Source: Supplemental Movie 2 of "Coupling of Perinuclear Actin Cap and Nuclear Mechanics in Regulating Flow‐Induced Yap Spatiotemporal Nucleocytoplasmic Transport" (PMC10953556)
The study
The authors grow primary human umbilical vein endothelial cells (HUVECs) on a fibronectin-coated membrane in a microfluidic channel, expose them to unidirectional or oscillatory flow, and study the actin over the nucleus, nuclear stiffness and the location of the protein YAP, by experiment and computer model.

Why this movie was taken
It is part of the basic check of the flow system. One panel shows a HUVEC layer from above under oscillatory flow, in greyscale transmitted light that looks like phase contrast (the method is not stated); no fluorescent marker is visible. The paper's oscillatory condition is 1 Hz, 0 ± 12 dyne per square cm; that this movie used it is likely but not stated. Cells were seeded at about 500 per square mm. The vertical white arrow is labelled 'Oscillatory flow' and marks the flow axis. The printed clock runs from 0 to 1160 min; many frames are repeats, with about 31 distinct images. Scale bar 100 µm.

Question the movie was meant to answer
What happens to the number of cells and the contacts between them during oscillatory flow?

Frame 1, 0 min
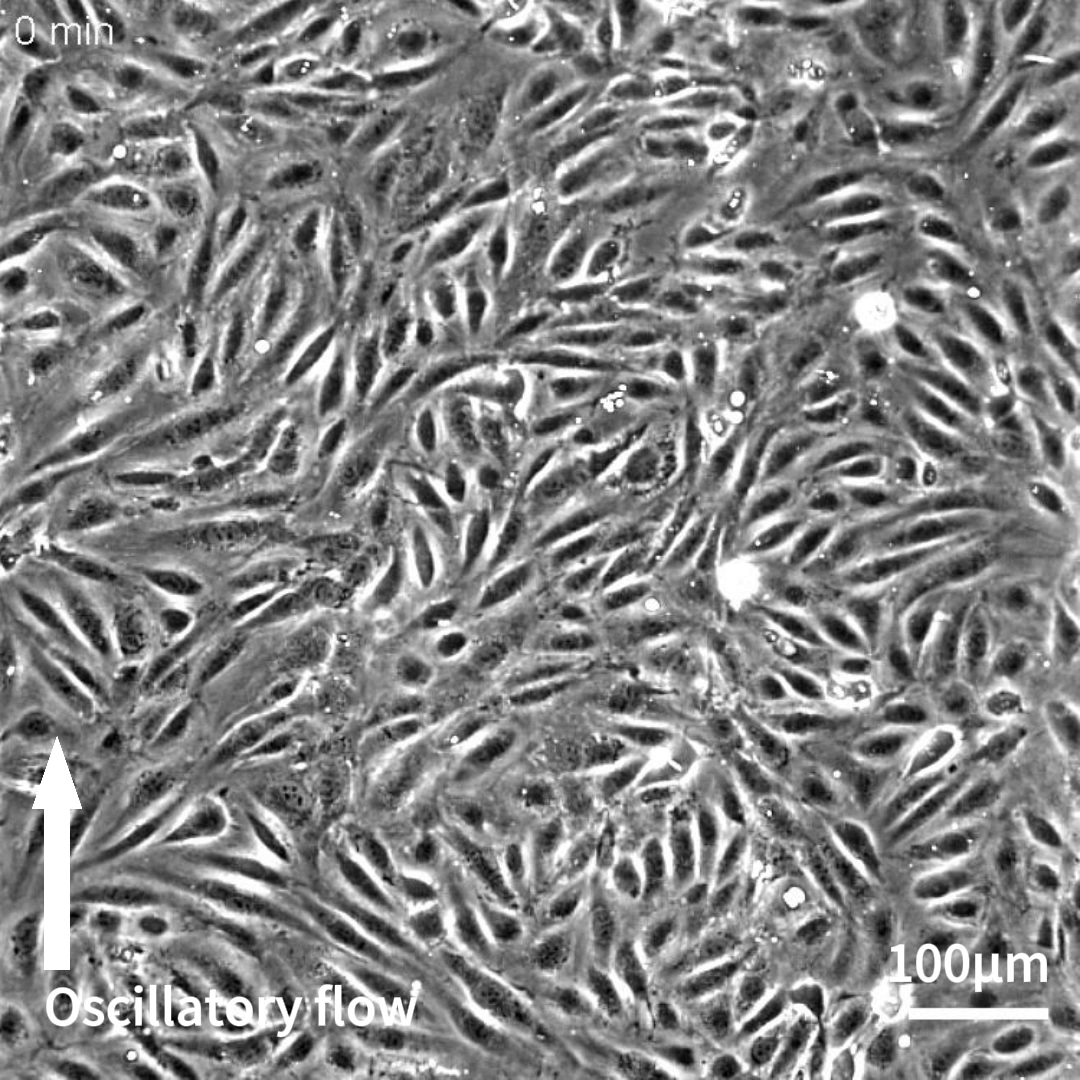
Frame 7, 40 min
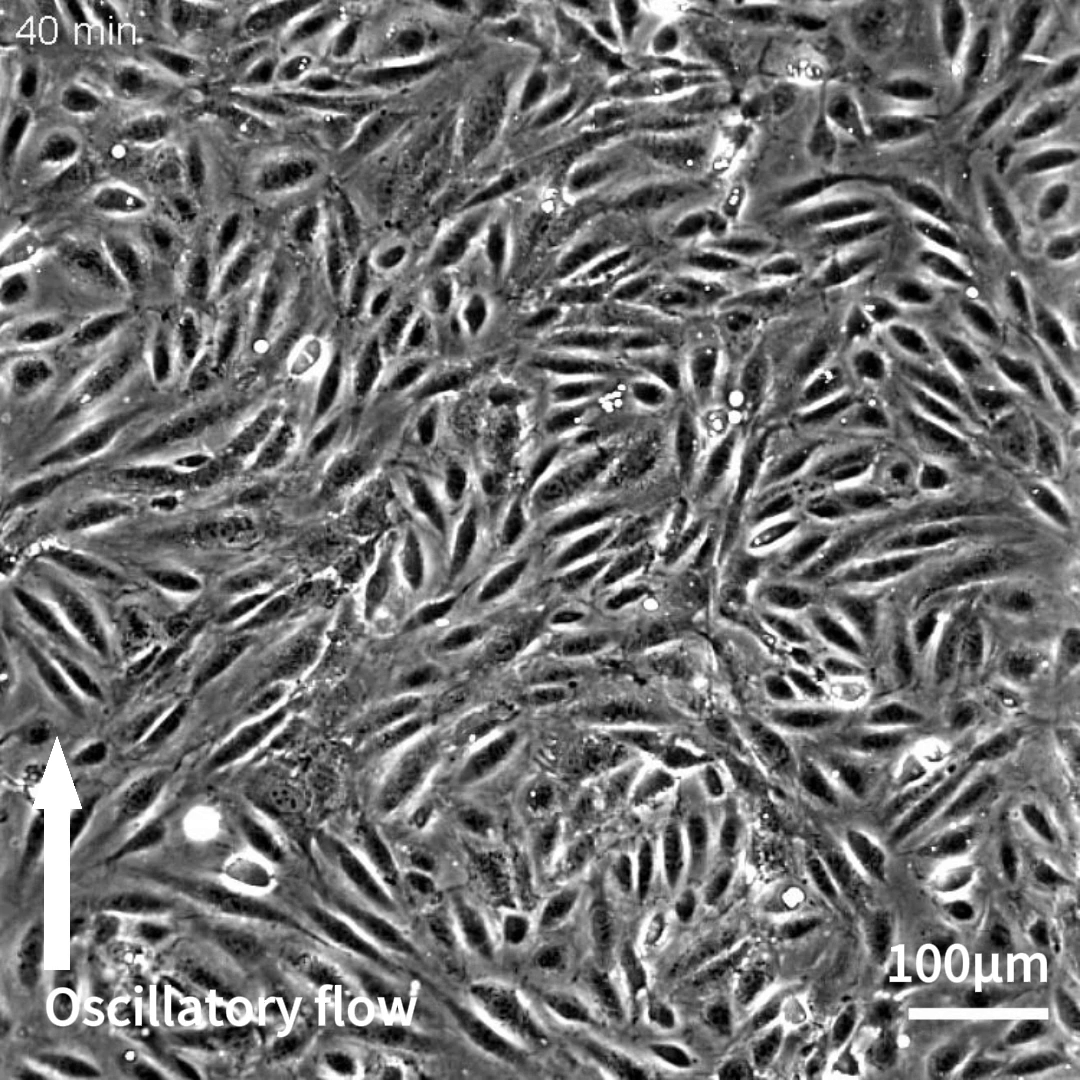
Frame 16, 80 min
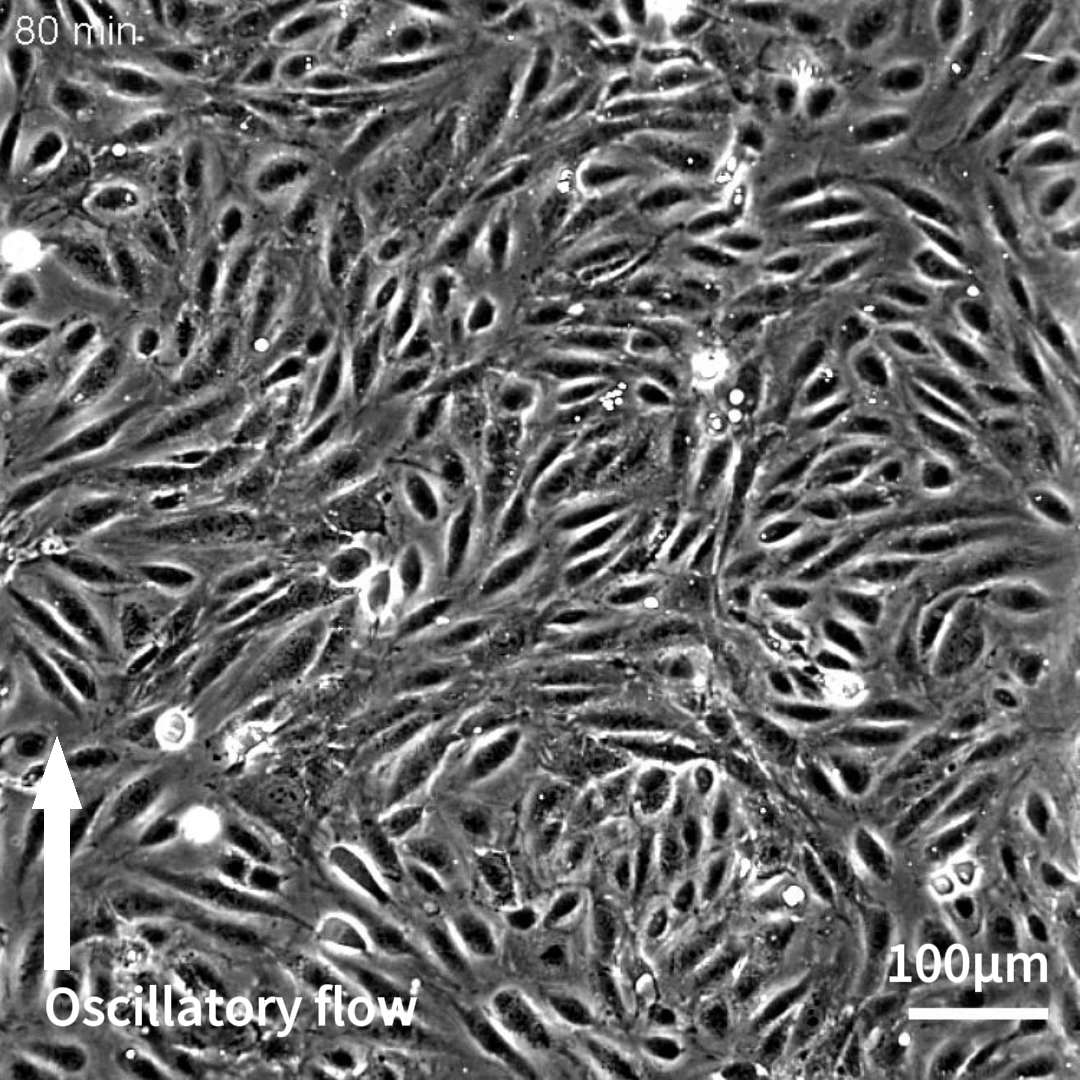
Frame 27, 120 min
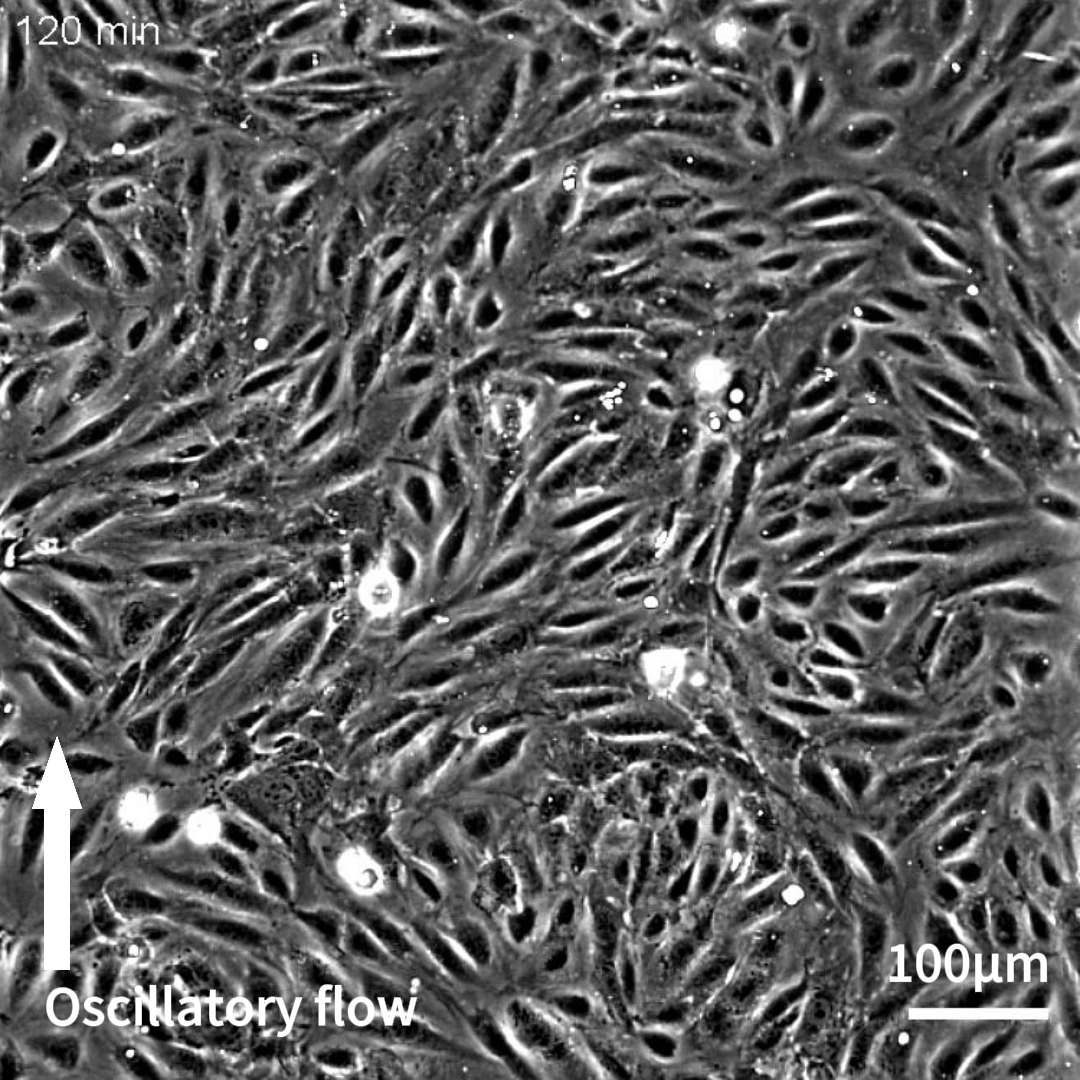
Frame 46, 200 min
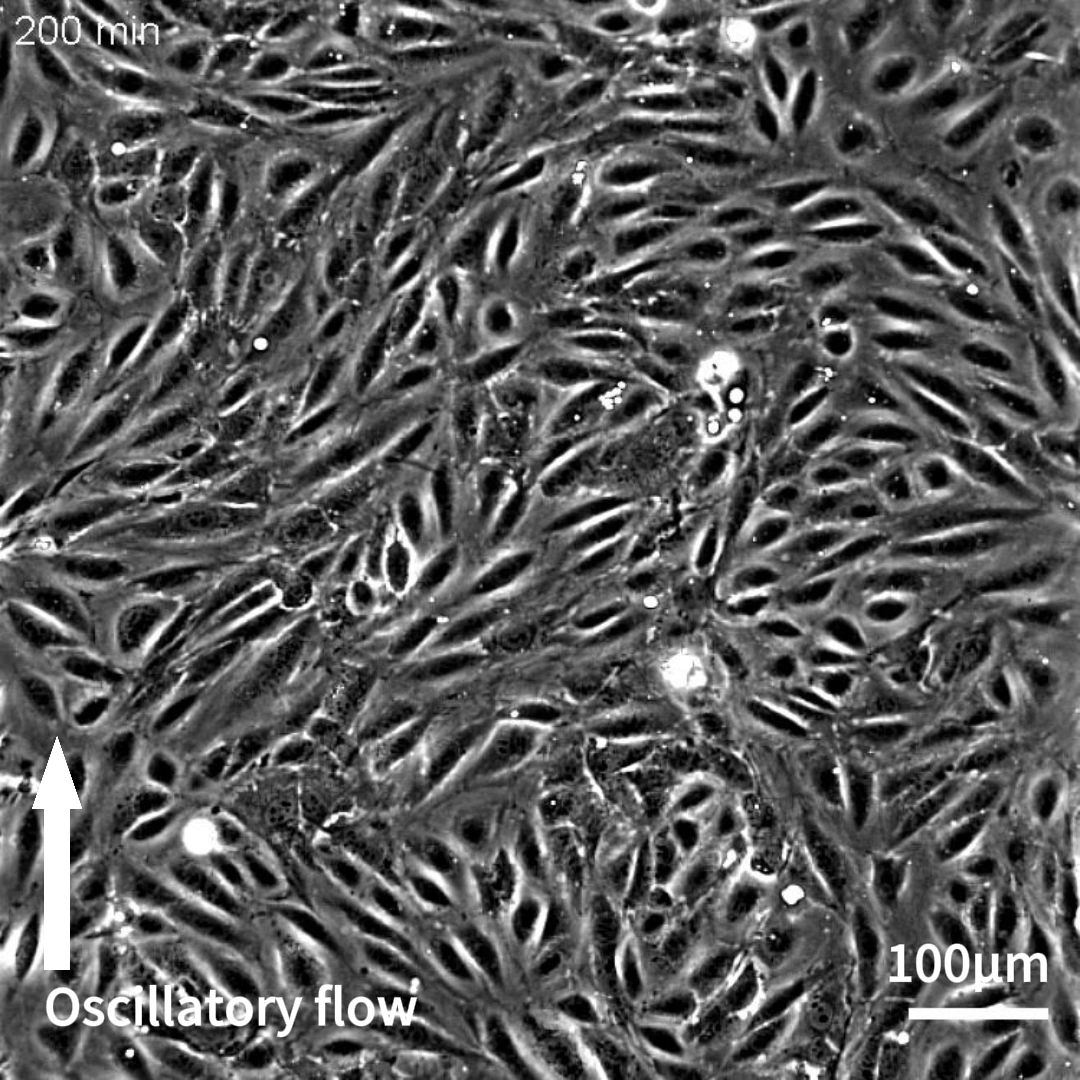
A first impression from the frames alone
A long-lived orientation defect sits over smooth, thin ground. Seen: in most close-ups from 0 to 1160 min, differently directed patches meet at a small, smooth zone with few cell bodies. It shifts modestly relative to the fixed particle and does not close although cells nearby divide. Known: elongated cell layers behave as nematics, and defects in other epithelia and cell layers can concentrate stress, thinning or extrusion. Inference: this may be a defect where cells are stretched thin, making it a candidate weak or leaky point that average cell counts would miss. Identity of the node across every interval is judged by eye.

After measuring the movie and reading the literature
A long-lived misalignment point in vessel-lining cells
In a sheet of blood-vessel cells under back-and-forth flow, a point where three differently aligned groups of cells meet lasted about 13 hours, but it lay on smooth ground in only about half of the images, and smooth ground stayed there after the misalignment had gone; whether the layer is thin or leaky there was not measured.

Elongated cells packed in a sheet line up with neighbours, and where patches of different direction meet, alignment must fail at points. The first reader saw such a point in an endothelial layer under oscillatory flow, on smooth ground, and proposed that the cells there are stretched thin.

What speaks against this comes first. Thickness, tension, junctions and leak cannot be measured here. The core is smooth in only 11 of 21 images. From 920 to 1160 min smooth ground lies there with no winding, on 28 of 28 circles. Smooth cores do not repeat in the unidirectional movie: 3 of 21 long-lived -1/2 tracks.

The misalignment itself is real. The movie has 30 distinct images, 40 min apart. One three-armed, -1/2 defect is linked in 21 of 21 images from 80 to 880 min, and circles of 60 px confirm it in 19 of 21, though 120 px circles do so in only 11. It is nearly still from 200 to 560 min, then moves. At 880 min a +1/2 is 40 µm away, and at 920 min both are gone, which looks like annihilation (inference). It does not span the whole movie.

Its ground is smoother than the same track placed elsewhere (p = 0.015, chosen after the fact), mainly at 240-560 min. Among long-lived -1/2 tracks in this movie, 10 of 14 show this, against 2 of 12 for +1/2; with wider smoothing it is 4 of 10 and 0 of 8. So the link is modest and depends on analysis. The simplest reading, inferred, is flat cytoplasm between cell bodies where three patches meet. No hole was seen, and no bright rounded blob lay near the track, though dim ones are missed.

Under unidirectional flow defects live up to 960 min but fall from 48 to 0; here they fall from 24 to 9. With one field per flow, the cause is not tested.

The source paper uses the movie for density and contacts. It simulates defects with uneven nuclear strain, and its opened figures do not map them in this layer. The nearest opened paper, PMC12518141, reports half-integer defects, long-lived pairs and their loss in sheared aortic endothelium. PMC10372565 reports low density at negative defects in fibroblasts. What is left as new is one HUVEC field under oscillatory flow.

I conclude: a real, ordinary defect, for part of its life on smooth ground; the weak-point idea is untested.

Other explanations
1. Stretched, thin or leaky spot (first reader). For: smooth core at 240-560 min, 9 of 9 images. Against: no hole seen, 0 bright rounded blobs near it, and smooth ground and winding come apart later. Thickness, tension and leak untested, so not excluded: 0.1.
2. A fixed surface feature pins the site. For: the core hardly moves from 200 to 560 min, and a smooth spot stays near (825,790) at the end. Against: the core then moves about 64 µm and vanishes while the particle, which shifts by only about 10 px in sampled frames, stays. 0.1.
3. Analysis artefact: smooth ground gives noisy orientation, so false defects. For: short-lived defects also lie on smooth ground, and the core effect weakens with more smoothing. Against: winding on 60 px circles in 19 of 21 images and survival at 50 px. As cause of the defect 0.05; as a contributor to the smooth-core effect 0.35.
4. Several smooth places were taken as one by eye. For: two or more coexist, and the late one has no winding. True in part: 0.8.

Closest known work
PMC12518141 (opened, passages), nearest: +1/2 and -1/2 defects in human aortic endothelial layers by phase contrast under steady shear of about 20 dyne per square cm, falling from over 400 pairs to about 0, with long-lived pairs. Same: endothelium, defect types, long life, loss with alignment. Left as new: HUVEC, oscillatory flow, one defect followed with its ground texture.
PMC10372565 (opened, passages): low fibroblast density at imposed -1 defects, and cites dispersal at negative defects in other cells. Same: few cell bodies at negative charge. Differs: integer, imposed, no flow.
PMC13469578 (opened, passages): modelled holes driven by +1/2 pairs. Differs: here -1/2 and no hole.
PMC10953556 (source, opened): simulated defects in an endothelial sheet.
PMC9165505 and PMC10112887: abstracts only.

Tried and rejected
First script returned nothing, rewritten. One fixed smooth node throughout: rejected. Excess rounding or death at the defect: not found. A strong rule that smooth spots mark defects: rejected, 10.8% vs 7.4%, p = 0.04, in one movie and not in the other. Tracks with over 10% of points on masked overlay were dropped from the track test. Drift: the large particle moves about 10 px in sampled frames; the second particle check was unreliable. Two searches for oscillatory-flow or density links gave no closer paper.

